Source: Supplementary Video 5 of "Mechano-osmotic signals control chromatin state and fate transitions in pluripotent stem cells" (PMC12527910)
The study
The authors use human induced pluripotent stem (hiPS) cells to ask how the physical state of the nucleus, growth factor signals and chromatin relate to one another when cells leave pluripotency. They change the culture medium, compress cells or alter osmolarity.

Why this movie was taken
To probe the physical properties of the nucleoplasm. LaminB1-RFP hiPS cells were transfected with nucGEMs, genetically encoded multimeric nanoparticles located in the nucleus, whose motion can be tracked. Left: pluripotency maintenance medium. Right: basal medium, which lacks the growth factors FGF2 and TGF-β1. Display is greyscale; nucGEM signal is the expected channel, and whether LaminB1-RFP is also shown is not stated. Spinning disk confocal, single focal plane, about 36 h after transfection; denoised with Noise2Void. The caption gives 10 ms per frame and the printed clock runs 0 to 3990 ms over 400 frames (the methods text says 100 ms intervals). Scale bar 5 µm. Time since the medium change is not stated.

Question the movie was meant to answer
How do the nanoparticles move inside the nucleus in each medium, and does their motion differ between the two?

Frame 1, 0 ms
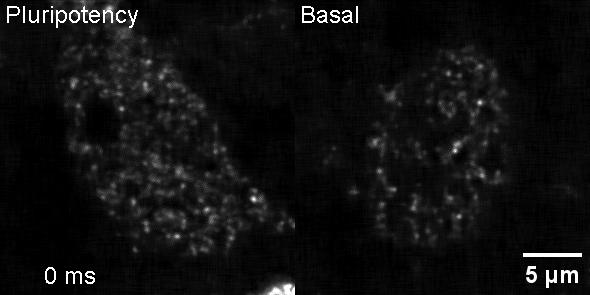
The nucleoplasm is a crowded, water-filled space threaded by chromatin and interrupted by nucleoli, and here its physical state is probed with nucGEMs. In published designs the protein is imported as monomers by a nuclear localization signal and assembles inside the nucleus into particles about 40 nm across, which stay there and are excluded from the nucleolus [PMC9410708]. Thermal collisions and active stirring should drive their motion, while macromolecular crowding and the chromatin mesh hinder it. Freer motion would suggest a more open or dilute interior, and confined motion a denser one. The experiment asks whether withdrawing FGF2 and TGF-β1 changes that environment.

In both media the particles have assembled into many separate puncta. In basal medium they fill a smooth oval that fits a nucleus, and surround broader empty regions, perhaps nucleoli or compact chromatin. In pluripotency medium they densely fill a larger territory around a sharply round, particle-free pocket about 3 µm across, probably a nucleolus. That territory runs out of the field and tapers to a corner, unlike the rounded lamin outlines of hiPS nuclei in the same study. It may be a distorted nucleus, or particles may also fill cytoplasm, in which case the pocket could be a vacuole. Without an identifiable lamina this stays open. Transient transfection also varies expression, so particle number says little about crowding. One still frame cannot show mobility; the following frames must.

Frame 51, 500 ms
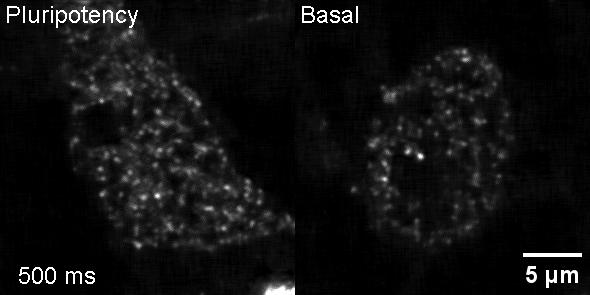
In both media the probed interior lets most nucGEMs move within tens of milliseconds, by the printed clock. A tenth to a fifth of the particle pattern survives 50 to 80 ms, while the outlines hold, so the particles are moving rather than the whole nucleus. Diffusion through water-filled gaps in the chromatin, including in and out of the focal plane, is the likely cause. The pattern spreads at about 2 µm²/s in both, or a tenth of that if frames were really 100 ms apart.

Nuclear structure still limits where particles go. In pluripotency medium the probable nucleolus stays particle-poor throughout. In basal medium the lower-central core stays mostly depleted, but particles fill a recess that reaches inward above it from the indented side, with two bright puncta there at 500 ms. Part of the central emptiness was therefore open nucleoplasm.

A patch at the basal nucleus's indented edge barely moves. It is the brightest of a row of stationary puncta at or just outside the smooth nuclear rim, perhaps particles aggregated or held in bodies beside the envelope.

No difference in mobility between the media is evident yet.

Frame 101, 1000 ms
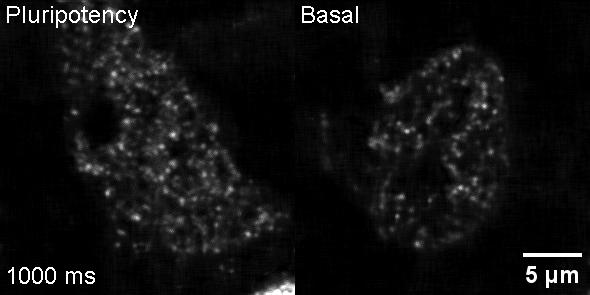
At both nuclei the nucleoplasm seems to be at a steady state: nucGEMs keep exchanging positions within a nuclear architecture that barely changes over this half second. Puncta again cannot be matched across gaps of about 80 ms, while both outlines hold. This fits diffusion among chromatin and nucleoli that rearrange far more slowly than the particles. In pluripotency medium the pocket persists, with particles moving around rather than filling it, which strengthens the nucleolus reading.

In basal medium the lower-central region stays particle-poor, but its border shifts between samples and a few puncta appear inside it by 1000 ms. It may be a nucleolus with particles passing above or below it, or denser chromatin that is partly permeable. The patch at the indented edge persists, consistent with trapping or aggregation.

Both populations lose their pattern faster than this sampling, so their mobilities still cannot be ranked. If frames were really 100 ms apart, motion would be tenfold slower than the clock implies.

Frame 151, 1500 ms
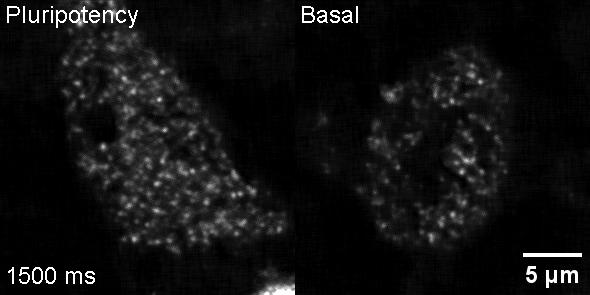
Nuclear architecture still sets where nucGEMs can go, while the particles themselves keep mixing within it. In both nuclei the puncta are rearranged at every sample, about 80 ms apart, but the outlines hold, so diffusion through slowly changing chromatin remains the best reading.

In pluripotency medium the probable nucleolus persists, though its apparent border narrows and widens as particles pass along it. A second, smaller particle-poor spot sits near mid-nucleus, clearest at 1170 ms and partly veiled by 1500 ms. Averaged over the interval it is a round void about 1.6 µm across holding a third of the signal around it, and the same void is present in the averages of the first second. It is therefore a structure, perhaps a small nucleolus or compact chromatin only partly in the focal plane, rather than a chance gap.

In basal medium the recess above the core loses about half the particles it held before 1000 ms, and the centre is largely empty by 1420 to 1500 ms. The loss lasts far longer than a particle needs to cross such a space, so the recess may have narrowed or shifted slightly out of focus. The lower-central core stays depleted. The patch at the indented edge remains in place, so it is still the clearest immobile population. Neither medium shows a resolvable mobility advantage.

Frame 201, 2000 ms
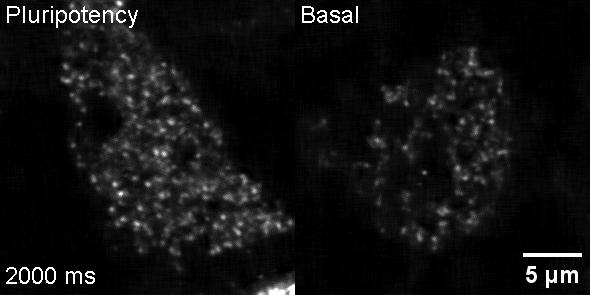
The nucleoplasm in both media stays in the same steady state: nucGEMs are redistributed between samples about 80 ms apart, while the larger barriers to their movement persist. In pluripotency medium the probable nucleolus still excludes particles, with a thin file of them along its outer side at 2000 ms. The mid-nuclear void is clear at 1580 ms, and again at 1920 and 2000 ms in the same place, as expected of a small nucleolus or compact chromatin.

In basal medium particles spread across the upper centre at 1580 ms and thin out by 1750 ms, and the recess above the core stays sparse. The lower core remains mostly depleted, but from about 1890 ms a single punctum appears inside it and stays at one site through 2000 ms, shifting by only about 0.2 µm. A particle diffusing as fast as those outside would leave within tens of milliseconds, so this one is probably trapped in, or bound to, the dense body that excludes the others.

The patch at the indented edge keeps its place. Its outline flickers, but the same body recurs, so immobile aggregated or enclosed particles remain the likeliest reading. Neither medium shows a clear mobility advantage.

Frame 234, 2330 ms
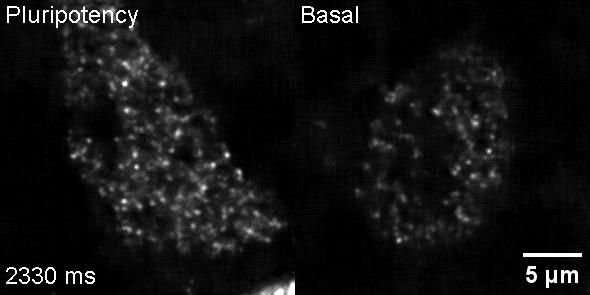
The nucleoplasm remains at steady state in both media: nucGEMs lose most of their arrangement even between samples only 50 to 60 ms apart, while the nuclear outlines and main barriers hold. Particles leaving the focal plane contribute as well as sideways diffusion.

In pluripotency medium the probable nucleolus stays empty. The strip between it and the nuclear edge holds particles at most samples but thins out at 2330 ms, so the nucleolus probably lies close to the envelope, leaving a narrow passage that few particles occupy at once. The mid-nuclear void is clear at 2060 and 2160 ms, less distinct at 2220 ms, and evident again by 2330 ms, as expected of a small structure overlain by passing particles.

In basal medium the single punctum inside the lower core holds its site throughout, in nearly every frame, while particles just outside keep changing places. It is probably one nucGEM, or a small cluster, caught in a much denser material than the nucleoplasm. The patch at the indented edge stays put as well. Most of the basal population is as mobile as before, and neither medium shows an evident mobility advantage.

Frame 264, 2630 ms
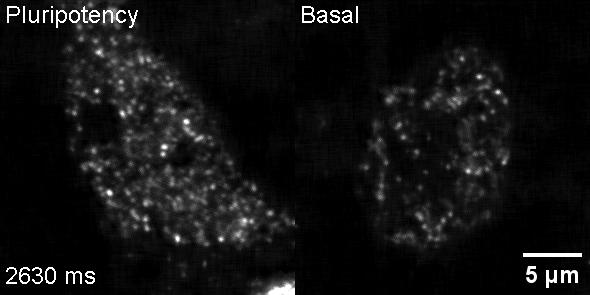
The nucleoplasm stays at steady state in both media: nucGEMs reshuffle between samples about 50 ms apart while the slower nuclear architecture holds. In pluripotency medium the probable nucleolus remains empty, and particles return to the strip outside it by 2380 ms, so that passage is open rather than blocked. The mid-nuclear void recurs at nearly every sample and is sharply bordered by particles at 2630 ms, in keeping with a small nucleolus or compact chromatin.

In basal medium the trapped punctum still holds its site inside the lower core, and a few others appear there briefly, while most particles occupy the core's periphery, including a file along one side at 2630 ms. This fits a large body that excludes most particles but can hold one that gets in.

Nuclear GEMs in fission yeast diffuse at about 0.55 µm²/s [PMC9410708], so the roughly 2 µm²/s implied here by the printed clock is fast. The 100 ms interval in the methods would instead give about 0.2 µm²/s. Human and yeast nuclei need not agree, so this comparison cannot settle the interval. The two media remain alike.

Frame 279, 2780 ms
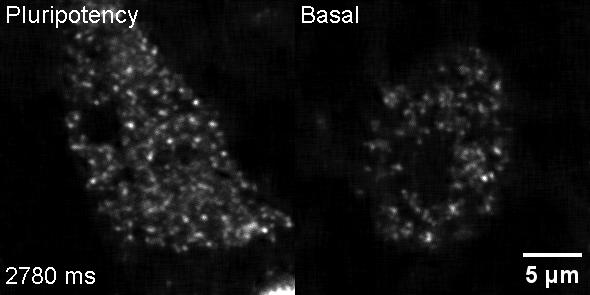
The nucleoplasm in both media remains at steady state, and nucGEMs rearrange quickly, though not completely: over 20 to 30 ms about a quarter to a third of the pattern survives. One bright punctum in the basal nucleus's upper centre is present in every 10 ms frame from 2730 to 2770 ms, shifting by less than 0.5 µm, then is gone by 2780 ms. It is probably one particle, slower than most, that diffused away or left focus.

In pluripotency medium the probable nucleolus stays empty, with particles still visiting the strip beside the nuclear edge. The mid-nuclear void fades around 2700 ms and returns at 2730 ms; by 2780 ms particles crossing it make it look divided. Particles repeatedly crowd the tapering end, perhaps a chromatin-poor pocket.

In basal medium the punctum held inside the lower core is last seen near 2690 ms, after about 0.8 s at one site. Escape, loss of focus or bleaching could each explain its end, but its long stay shows that a particle can be nearly immobilized there. The core otherwise stays depleted, and the file along its side has dispersed by 2660 ms, so that was a chance alignment. The patch at the indented edge persists. Neither medium shows a clear mobility advantage.

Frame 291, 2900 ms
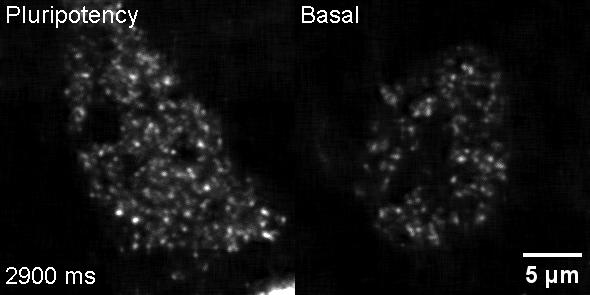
The nucleoplasm remains at steady state in both media: nucGEMs rearrange substantially over each 20 ms step while the main barriers hold. In pluripotency medium the probable nucleolus stays empty, with particles outlining its rim at 2800 ms. The mid-nuclear void blurs around 2820 to 2860 ms, then reopens at 2880 and 2900 ms as one clear void. Another particle-poor spot, under 1 µm across, recurs between the nucleolus and mid-nucleus. It has been depleted at this site in earlier averages too, so it is probably compact chromatin or a very small nucleolus.

In basal medium the core stays largely depleted, and its long-held punctum has not returned. From 2830 ms a loose group of puncta occupies the upper centre, changing shape from frame to frame but staying near one place until it is compact at 2900 ms. This may be a pocket of nucleoplasm that briefly confines mobile particles, but replacement by new particles would look the same. Unlike it, the patch at the indented edge is stationary. Neither medium shows a clear mobility advantage.

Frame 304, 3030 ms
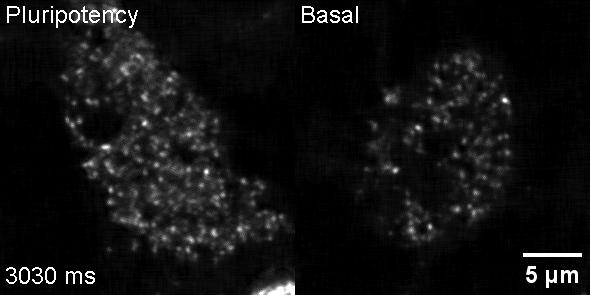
The nucleoplasm stays at steady state in both media, with nucGEMs changing places over each 20 to 30 ms step while the largest barriers hold. In pluripotency medium the probable nucleolus remains empty, and by 3030 ms particles line its outer rim and lower border. The mid-nuclear void blurs at 2940 ms but is sharp again at 3010 ms, so a small excluding body remains the best reading. The smaller particle-poor spot nearer the nucleolus fills partly in this interval. Because it had stayed depleted at the same place until now, it is probably a small body that particles pass above or below, rather than a chance gap. A new gap near the tapering end, seen at 2940 and 2960 ms, fills by 2990 ms and has no such history.

In basal medium the compact upper-central group has dispersed by 2940 ms, so any confinement there was brief. Particles on the side opposite the indentation, grouped apart from those above at 2920 to 2940 ms, later merge with them, showing no lasting barrier between them. The lower core stays depleted, and the edge patch stays in place. Neither medium shows a clear mobility advantage.

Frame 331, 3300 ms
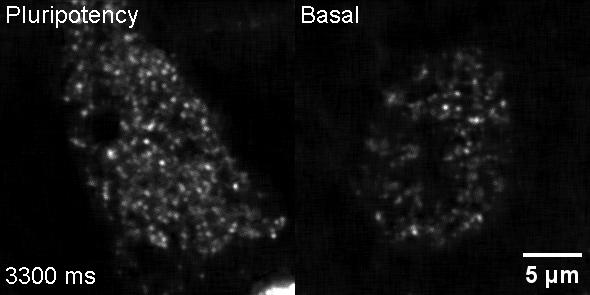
The nucleoplasm remains at steady state in both media: nucGEMs are redistributed between samples 40 to 50 ms apart, while the large excluding bodies stay where they were. In pluripotency medium the probable nucleolus is never filled. Particles ring it at 3080 ms, sit as a small cluster in the outer strip at 3160 ms, and leave that strip sparse by 3300 ms, as expected of a few particles passing through a narrow space. The mid-nuclear void blurs at 3080 to 3120 ms but is distinct again at 3160 and 3210 ms.

In basal medium a band of puncta crosses the centre at 3080 ms, and over the interval particles refill the recess that reaches inward above the lower core, which had been sparse since about 1000 ms. The depleted region therefore keeps its position, but access to the space beside it changes over seconds, perhaps as chromatin shifts or the focal plane moves slightly. The edge patch looks smaller at 3160 ms and fuller at 3210 ms, but such single-frame changes are within its usual flicker and it never moves. Neither medium shows a clear mobility advantage.

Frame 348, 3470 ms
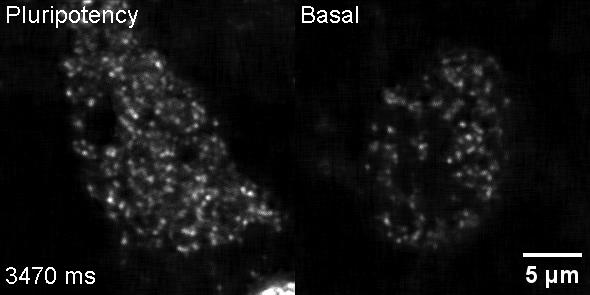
The nucleoplasm remains at steady state in both media: nucGEMs are redistributed over each 20 to 30 ms step, while the main excluding bodies persist. In pluripotency medium the probable nucleolus stays empty, and puncta keep passing along its outer strip, with several there at 3330 and 3470 ms. The mid-nuclear void is blurred at 3380 ms but returns to the same place at 3410 and 3470 ms, further supporting a small nucleolus or compact chromatin.

In basal medium one or a few puncta recur at the inner border of the depleted centre, on the indented side, from 3300 to 3380 ms and again at 3470 ms. They occupy the refilled recess, where the average signal now matches that of the open nucleoplasm. Turnover of mobile particles in this space is the simplest reading, though a slow particle could contribute. The lower core stays mostly depleted. The edge patch stays in place and brightens in some frames, as at 3380 ms, without any lasting change. Neither medium shows a clear mobility advantage.

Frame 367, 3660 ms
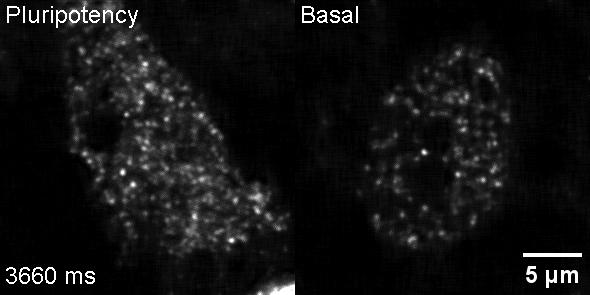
The nucleoplasm remains at steady state in both media, and nucGEMs are redistributed over most 30 to 40 ms steps while the main excluding bodies hold. In pluripotency medium the probable nucleolus stays empty. A bright punctum at its outer lower border keeps nearly the same place in each frame from 3600 to 3630 ms, perhaps one particle slowed in the narrow space beside the envelope, though replacement cannot be excluded. The mid-nuclear void is evident through 3600 ms, then blurs by 3660 ms, as it has before when particles pass over it.

In basal medium puncta again recur in the recess, at 3500 to 3560 ms and at 3630 to 3660 ms, with particle-poor zones above and below. These zones are probably two lobes of one indented body or two bodies, nucleoli or compact chromatin, with nucleoplasm reaching in between them. The edge patch is dim at 3660 ms but stays in place. Neither medium shows a clear mobility advantage.

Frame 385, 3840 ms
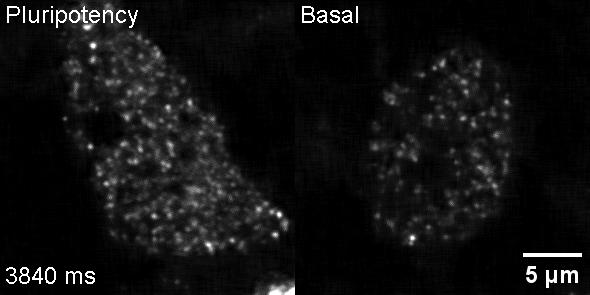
The nucleoplasm remains at steady state in both media: nucGEMs are mostly redistributed over each 30 ms step while the main excluding bodies hold. In pluripotency medium the probable nucleolus stays empty. Two bright puncta below it at 3660 ms have possible counterparts roughly 1 µm away at 3690 ms, but other particles crowd the same space and their identity is unproven. A step of that size is plausible for particles spreading at the population's roughly 2 µm²/s by the printed clock. The mid-nuclear void returns, most sharply at 3810 ms.

In basal medium a loose group of puncta occupies the indented side of the depleted core from 3720 to 3840 ms, supporting a nucleoplasmic recess reaching inward between excluding zones. The core stays depleted and the edge patch persists. Bright signal also recurs at one site on the rim below the core, ending as a distinct punctum at 3840 ms; this may be a slow particle near the envelope or a pocket repeatedly refilled. Neither medium shows a clear mobility advantage.

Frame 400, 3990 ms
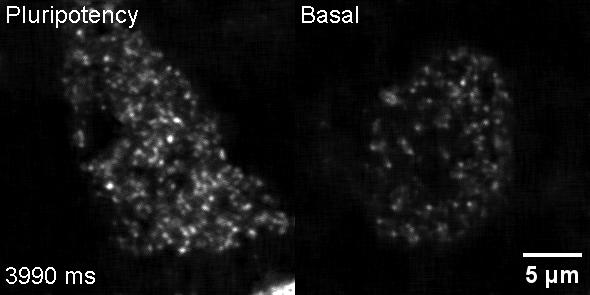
The nucleoplasm ends the movie much as it began: most nucGEMs change places over each 20 to 50 ms step around excluding bodies that hardly move. In pluripotency medium the probable nucleolus stays empty; particles thin out in its outer strip around 3890 ms and are back there by 3990 ms. The mid-nuclear void is broad from 3860 to 3940 ms and small by 3990 ms, so particles still pass over or beside it. The smaller spot near the nucleolus is largely filled here.

In basal medium the bright rim punctum below the core dims after 3840 ms, though puncta keep appearing near that site. Another punctum recurs at one site on the rim opposite the recess from about 3860 to 3960 ms, then fades, probably a particle briefly slowed near the envelope, though replacement is possible. The recess still holds puncta. The edge patch remains where it was at 0 ms. It and most of the neighbouring stationary bodies have dimmed by a quarter or more while the nucleoplasm has not, as expected of bleaching particles that do not exchange with the mobile pool.

Across the movie, architecture shapes particle access in both cells. Particle patterns spread at about 2 µm²/s by the printed clock in each, with no difference beyond the variation within one cell, but one cell per medium leaves the effect of growth factor withdrawal unresolved.

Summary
The probed interior works here as a crowded fluid divided by chromatin and nucleoli. Inert nucGEMs diffuse through its accessible spaces while denser bodies exclude most of them. In both media the particle pattern decays quickly: by the printed clock under half survives 10 ms, a quarter to a third survives 20 to 30 ms and about a fifth survives 50 ms. The outlines and main barriers barely changed over 3990 ms.

In pluripotency medium a round particle-free pocket about 3 µm across, probably a nucleolus, persisted throughout, with puncta passing through the narrow strip outside it. A void about 1.6 µm across near mid-nucleus was present from the start and only veiled at times by passing particles.

In basal medium particles surrounded a broad depleted core. A recess beside it was full before 1000 ms, sparse until about 3000 ms and then refilled. One punctum sat inside the core at a single site from about 1890 to 2690 ms, so a few particles are held almost still. A row of stationary puncta along the indented side, the patch among them, never moved. No lamina can be identified; the basal oval fits a nucleus, but the angular pluripotency territory is less certain.

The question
The movie answers this partly. In both media most particles are mobile, exchange places within fixed architecture and avoid the excluding bodies. The spread of the particle pattern gives about 2 µm²/s in each by the printed clock, or 0.2 µm²/s if frames were 100 ms apart; nuclear GEMs in fission yeast move at about 0.55 µm²/s [PMC9410708].

It shows no clear difference between media. The basal pattern spreads slightly faster but fades slightly more slowly, and both differences are comparable with the variation between parts of one cell or between time segments. One cell per medium cannot separate a treatment effect from cell-to-cell variation, and a pattern average could hide a subpopulation of slow particles. The sparser basal particles may only reflect lower expression. Particle tracking in many nuclei, with the frame interval settled, would be needed.

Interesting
First, the punctum held in the basal core for about 0.8 s moved by only about 0.2 µm while particles outside changed places within tens of milliseconds. The long stay is well supported. That it is one nucGEM trapped in a nucleolus is a guess; it could be a cluster or bound to chromatin. A nucleolar marker with longer tracking would test it.

Second, the stationary puncta along the basal nucleus's indented side lie at or just outside the smooth rim, and most dim by a quarter or more while the nucleoplasm does not. This argues against mobile particles refilling a pocket. They could be aggregates, particles left in the cytoplasm or autofluorescent vesicles. Lamina and lysosome markers would place them, and photobleaching would test exchange.

Third, the pluripotency territory tapers to a corner, whereas lamin-outlined hiPS nuclei in the same study are rounded. It may be a distorted nucleus, or particles may also fill the cytoplasm, making its round voids vacuoles or droplets. I am unsure. Imaging the LaminB1 channel of the same cell would settle it, and matters before any comparison of crowding.

